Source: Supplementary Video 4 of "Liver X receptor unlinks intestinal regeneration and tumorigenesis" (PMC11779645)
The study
The authors use mice and intestinal organoids to test what the nuclear receptor LXR, a regulator of cholesterol balance, does in the gut lining after damage and in tumours. In culture they activate LXR with the drug GW3965, dissolved in DMSO.

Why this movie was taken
It is the vehicle (DMSO only) condition of a replating test; a companion movie shows GW3965. Organoids from wild-type (C57BL/6) mouse colon were grown for 5–6 days with DMSO, digested to single cells, and 10,000 live colon cells were reseeded in a 20 µl Matrigel dome in a 48-well plate, again with DMSO. By protocol, the medium is a stem cell medium containing a WNT surrogate for the first 3 days, then a differentiation medium without it. Single-panel greyscale bright-field view from an Incucyte imager, no fluorescent marker; one image every 4 h for 6 days, with the clock printed at lower right. Scale bar 1.70 mm; field 7.23 x 5.65 mm.

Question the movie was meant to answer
What becomes of single colon cells replated with vehicle alone over 6 days, in the number and size of any organoids?

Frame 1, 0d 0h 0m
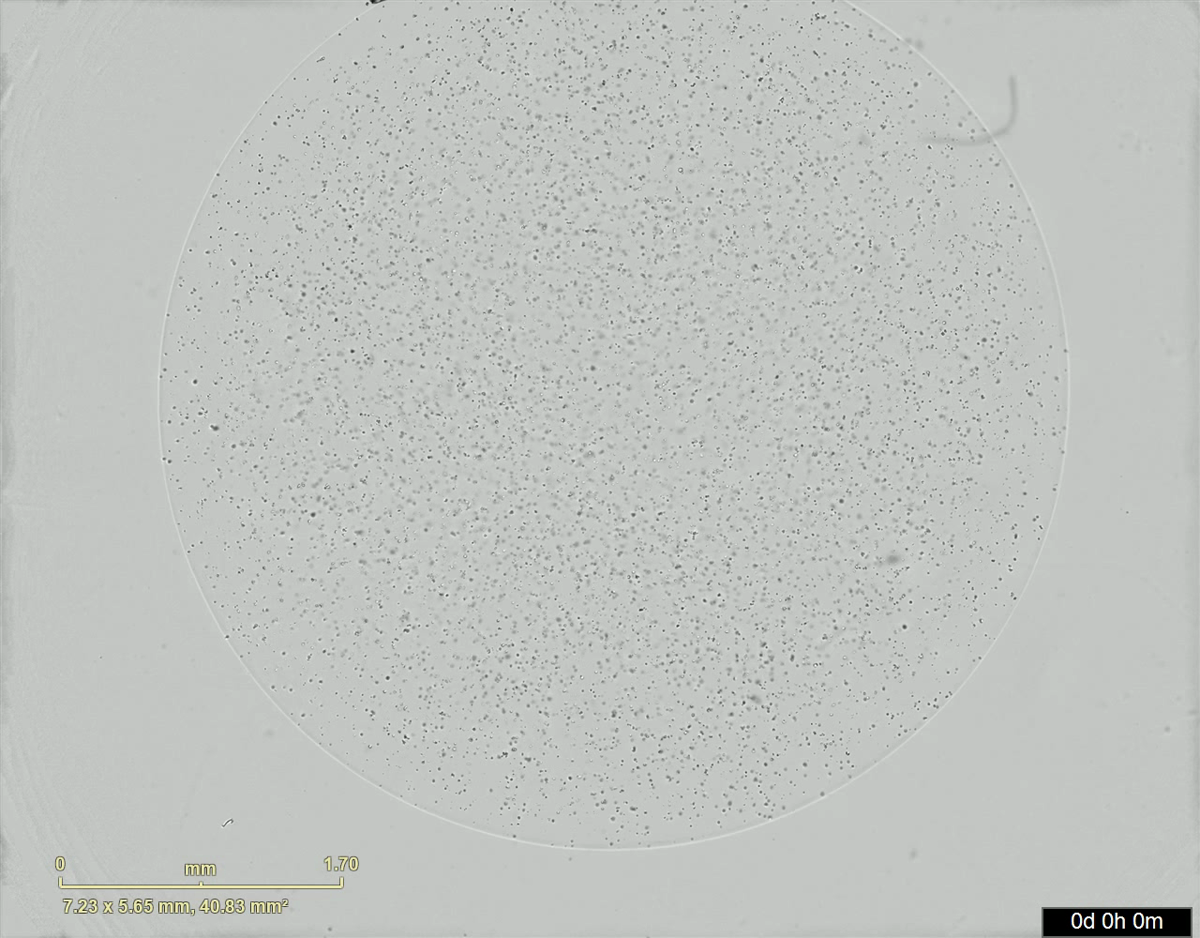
Colon epithelial cells from dissociated organoids have just been returned to isolation, without neighbours, polarity or a lumen, and each must now survive, divide and rebuild an epithelium or die. The colon lining is normally renewed by stem cells at the crypt base, kept proliferative by WNT and other niche signals, while their progeny differentiate and are shed. Here Matrigel stands in for basement membrane and the WNT surrogate for part of the niche, until its planned withdrawal at day 3. In other organoid work, only a minority of single cells, mostly stem or early progenitor cells, found a new organoid; many others die from loss of contact (anoikis) or are already differentiated. Replating therefore tests how much regenerative capacity the first culture preserved, and DMSO gives the baseline for judging LXR activation.

At time zero, thousands of cells lie scattered fairly evenly through the dome as specks roughly one cell across, some blurred because they sit at different depths in the gel. No cyst or lumen is visible, so any later organoid must be built from these cells, although a few small clumps may have survived digestion. Bright-field contrast alone cannot yet distinguish stem cells from differentiated cells, or living cells from dying ones.

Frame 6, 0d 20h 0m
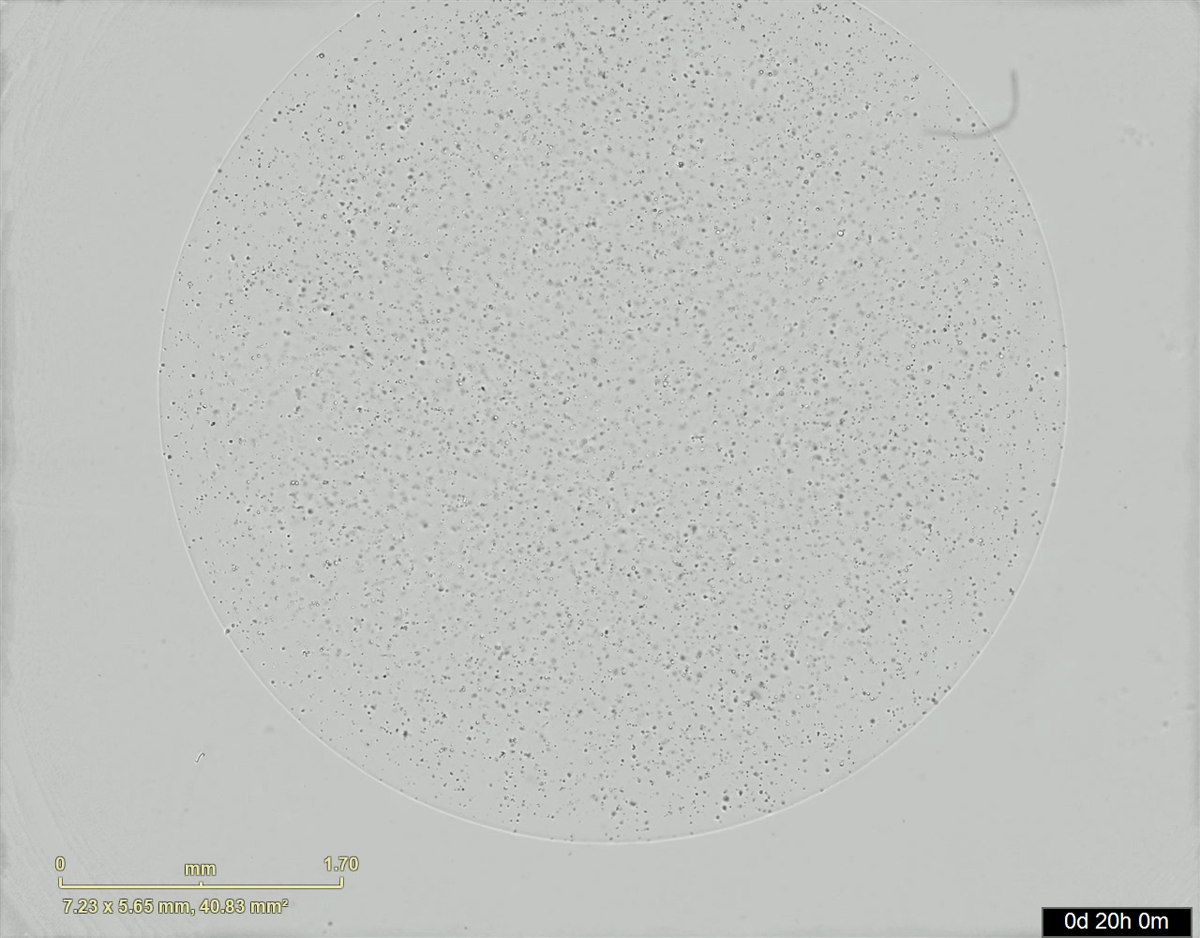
Twenty hours after isolation, the colon cells are still in a founding phase: no unmistakable cyst or lumen has appeared, and most remain single specks, still spread evenly through the gel. A small minority look rounder and slightly larger than at the start, with a few showing a bright centre inside a dark rim. These may be survivors that have swollen, divided once or twice or begun to enclose a space, although focus drift at this magnification could mimic so small a gain.

The delay is expected: in other organoid work, isolated intestinal cells spend about the first day recovering from digestion, re-engaging matrix through integrins and re-entering the cell cycle, often with YAP active, before dividing into a small cyst. The roughly steady number of specks does not mean that most cells survive, because Matrigel holds dead cells in place. Viability and founding capacity therefore remain unresolved until some cells clearly outgrow their neighbours.

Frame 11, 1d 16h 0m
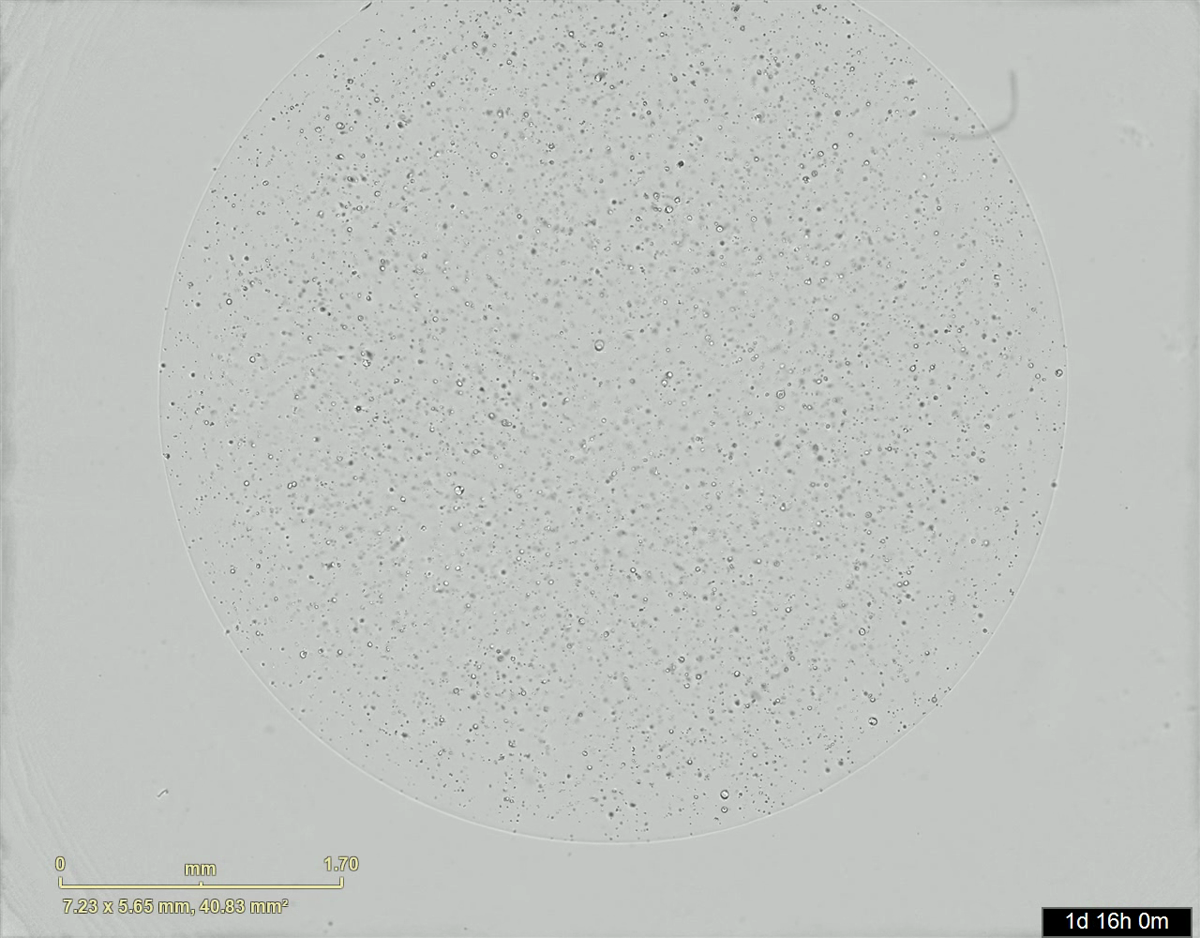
A minority of the colon cells have now begun organoid formation, turning into small hollow cysts. Scattered through the dome are dozens of round bodies with a dark rim and bright centre, the largest about 50–60 µm across, while most neighbours remain specks. One near the dome's centre is still about 30–35 µm across at 1d 4h, then reaches about 60 µm by 1d 16h, sliding roughly 80 µm through the gel past specks that stay put. Enlargement of single bodies among unchanged neighbours favours real expansion over the focus drift considered earlier. The slide may mean a locally loose gel or active movement; organoid migration has been filmed in pancreas-derived cultures (PMC7903752).

The founders are probably dividing under WNT support, polarising with their apical faces inward and sealing tight junctions, so that ion and water secretion (partly through CFTR in other organoids) inflates a lumen. Divisions cannot be resolved here, so the share of growth due to new cells versus fluid is unknown. The uneven start suggests that founders differ in stemness, damage or cell-cycle entry, although some larger cysts may come from undigested clumps. The unchanged specks could be dead, differentiated or merely slow.

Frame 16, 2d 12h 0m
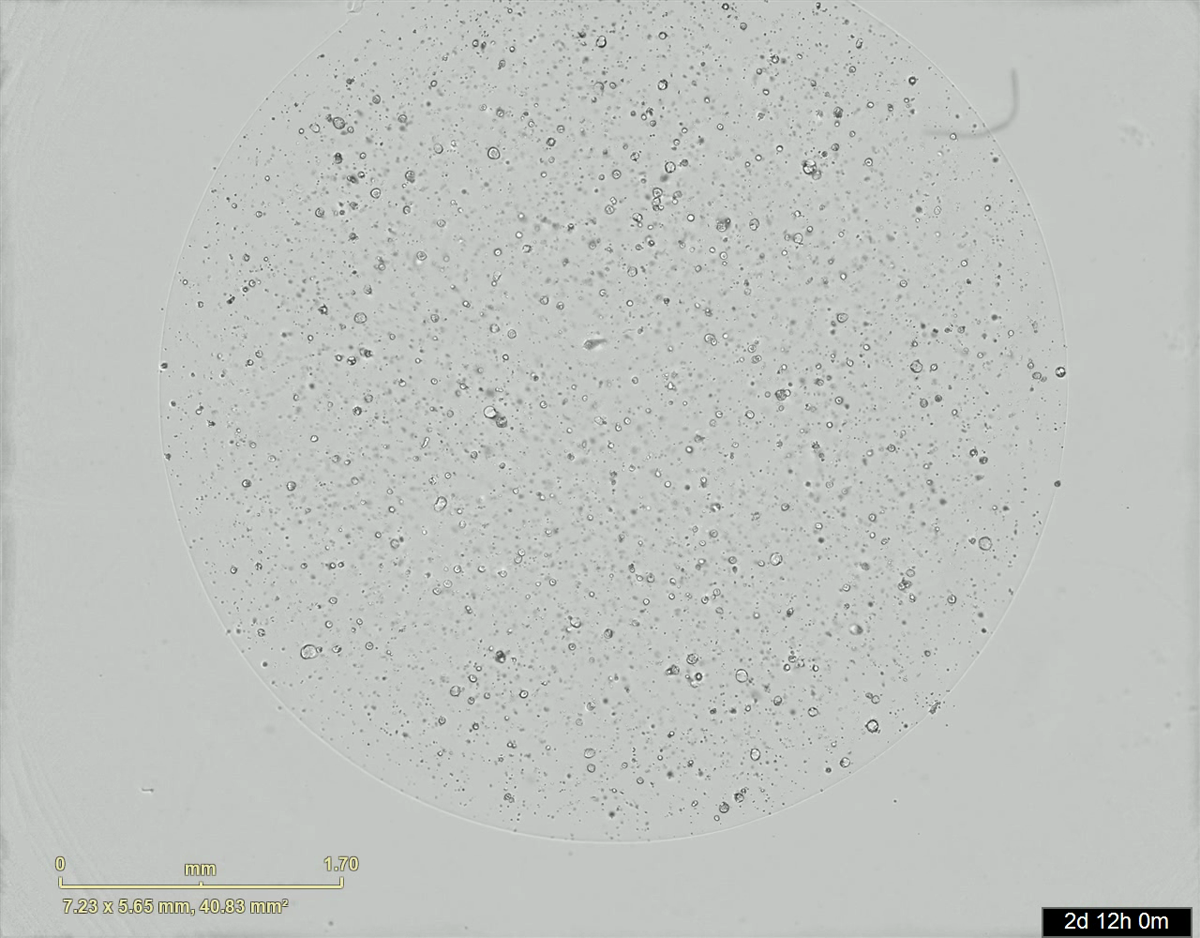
The colon cells have moved from sporadic founding to a broad wave of organoid formation: some two to three hundred small cysts now stand out across the dome, up from dozens, and the largest have reached about 80–100 µm. Both recruitment and growth contribute, because bodies that were barely more than specks at 1d 16h become clear rings by 2d 4h to 2d 8h, while established cysts, such as one near the dome's lower right edge, keep enlarging. With the WNT surrogate still due to be present, founders are probably cycling and inflating their lumens together, the slower ones simply having started later.

Growth is not secure, however. The early cyst near the dome's centre enlarges until 2d 0h, shrinks to a small folded outline by 2d 4h, is a compact dark body at 2d 8h and an elongated smear at 2d 12h. The loss of its lumen within one 4 h interval suggests rupture or collapse, with displacement or spreading in the gel afterwards. Some other bodies look dark and dense, perhaps solid clusters or cysts filling with dead cells. Many specks still show no growth, so founding remains a minority outcome.

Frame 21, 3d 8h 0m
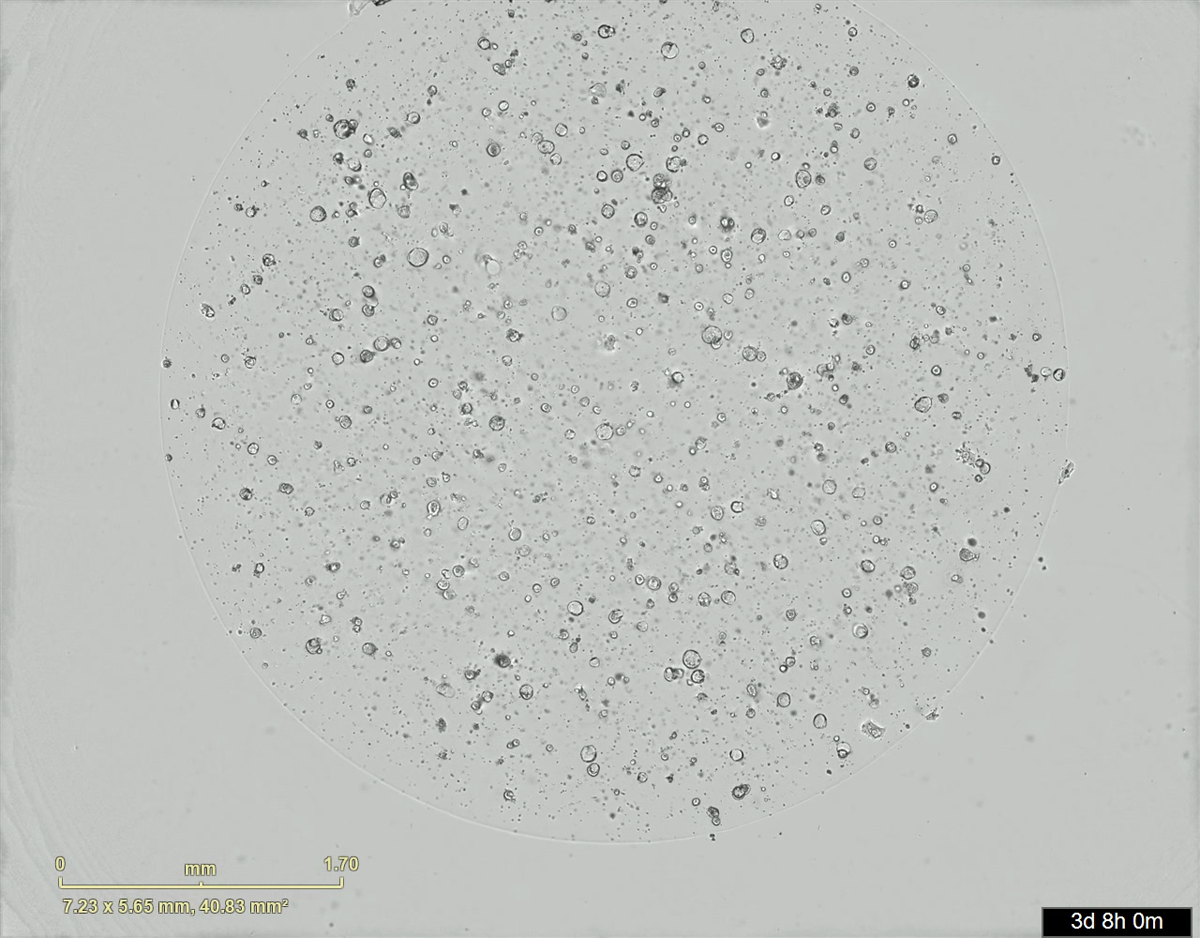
The colon organoids are now expanding quickly, but some of the largest cannot hold their shape, and at least one changes from cyst to flat sheet. More cysts stand out across the dome, and the largest reach about 120–140 µm. One upper-left of the dome's centre roughly doubles its diameter in 20 h, a fourfold larger wall. Division alone would need about two rounds, so its cells are probably also flattening as lumen fluid stretches them.

The large cyst near the dome's lower right edge is oval at 3d 0h, grows a jagged flat skirt by 3d 4h and is mostly a thin patch about 150 µm long by 3d 8h. This looks less like death than attachment: its epithelium has probably met the plastic where the gel is thin, opened and spread. A small irregular body on the right edge of the dome also stretches from 2d 20h. A cyst left of and below the centre behaves differently. It reaches about 140 µm at 3d 4h, then is roughly half that, thick-rimmed around a small bright space, by 3d 8h, probably having lost lumen fluid through a leak or rupture.

A loose fibre outside the dome vanishes and the whole dome jumps slightly between 2d 20h and 3d 0h, consistent with the planned medium change. Surviving cysts keep enlarging, so any effect of WNT withdrawal is not yet apparent.

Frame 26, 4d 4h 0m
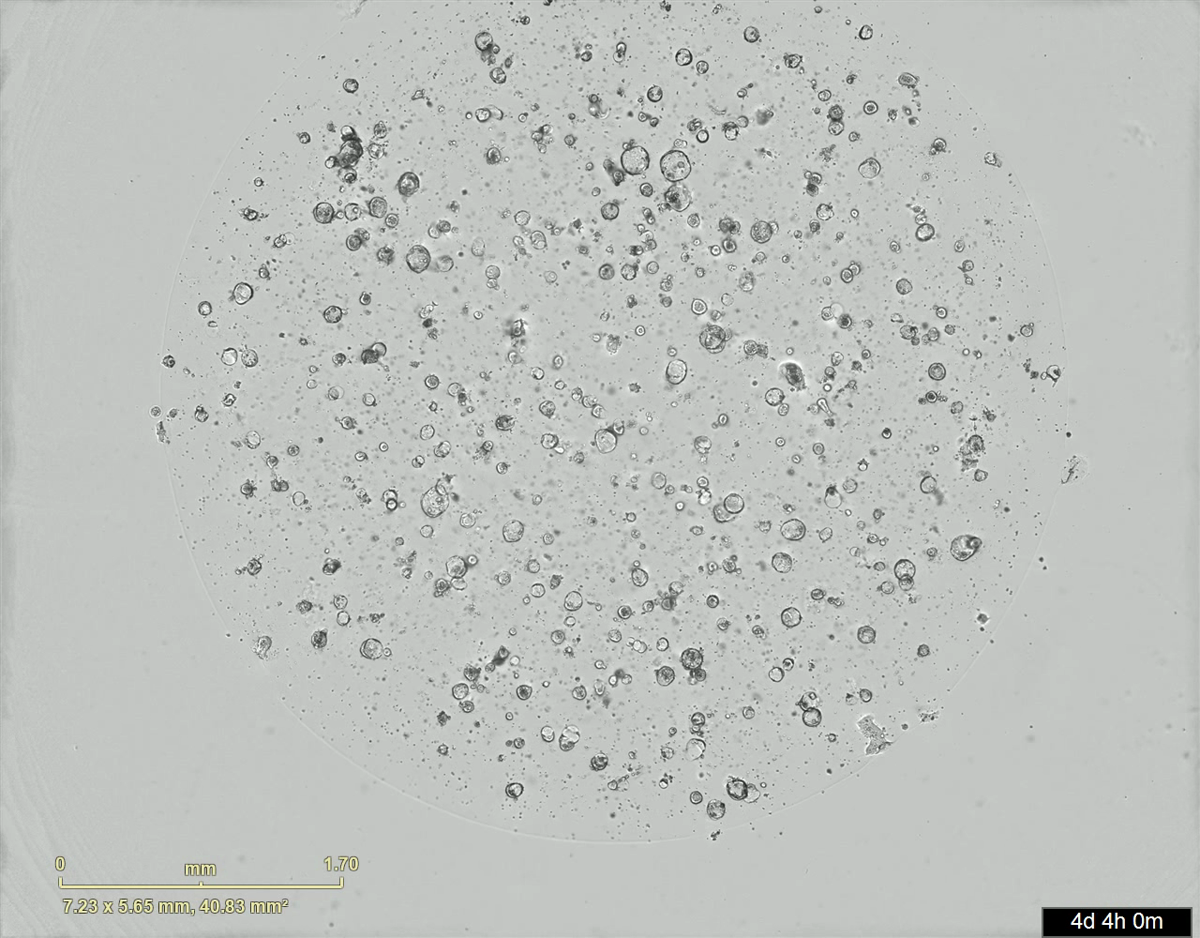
The colon organoids have shifted from founding to growth of those already established: the most obvious gain is now in size rather than number. The largest cysts reach roughly 180–190 µm, and two neighbours above the dome's centre keep enlarging through 4d 4h, more than a day after the scheduled WNT withdrawal. Cells already committed to the cycle, plus continued lumen secretion, could sustain this; growth alone does not show that stem cells persist.

Fates are diverging, and deflation proves reversible. The cyst left of and below the centre, shrunken at 3d 8h, is a smooth sphere of about 100 µm again by 3d 12h and about 170 µm by 3d 20h, before turning mottled and irregular. Recovery within 4 h is too fast for division, so its wall probably resealed and pumped fluid back. A large cyst upper-left of centre swells until about 4d 0h, then is slightly smaller and darker, suggesting partial deflation. Near the lower right edge, a cyst beside the flat patch swells until 4d 0h and is gone by 4d 4h as the patch lengthens into its place, as if it too opened and joined the sheet.

More organoids now look dark-walled or dense, and the upper-left cluster has become a crowded dark mass. Wall thickening during differentiation, dead cells shed into lumens, or overlapping neighbours could each explain this. Many specks still show no growth.

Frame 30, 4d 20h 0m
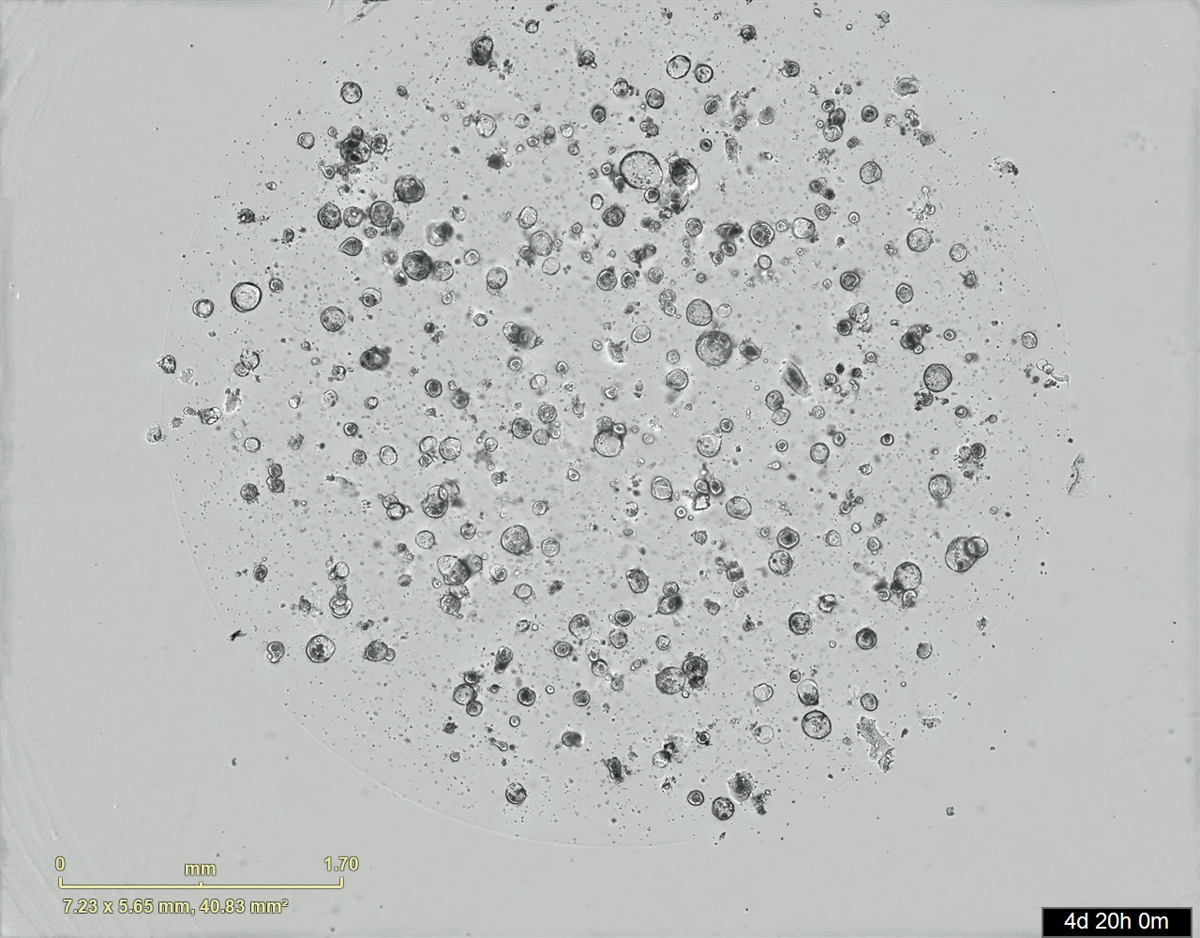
The established colon organoids keep enlarging while their fates split further, nearly two days after the scheduled WNT withdrawal. One of the two neighbouring cysts above the dome's centre swells from about 180 to 250 µm, mostly after 4d 12h, while the other stays round at about 190 µm until 4d 16h and is a dark, irregular body of about 155 µm, with a pale gap beside it, by 4d 20h. This is a clear collapse within one 4 h interval, too abrupt for gradual loss of cells and more likely rupture with loss of lumen fluid. In the same interval the whole dome shifts slightly and loose debris appears outside it, so the plate was probably handled and that may have triggered the collapse. The culture as a whole did not deflate: most cysts still grow, though less than before. Mid-sized cysts near both sides of the dome reach about 180 µm.

Many intact organoids are now darker and more granular. The cyst upper-left of centre, which I read as partly deflating, has enlarged again while darkening, so darkening need not mean collapse. Thicker, differentiating walls or shed cells retained in the lumen are both plausible. Organoid number shows no obvious rise, suggesting that founding has largely ended.

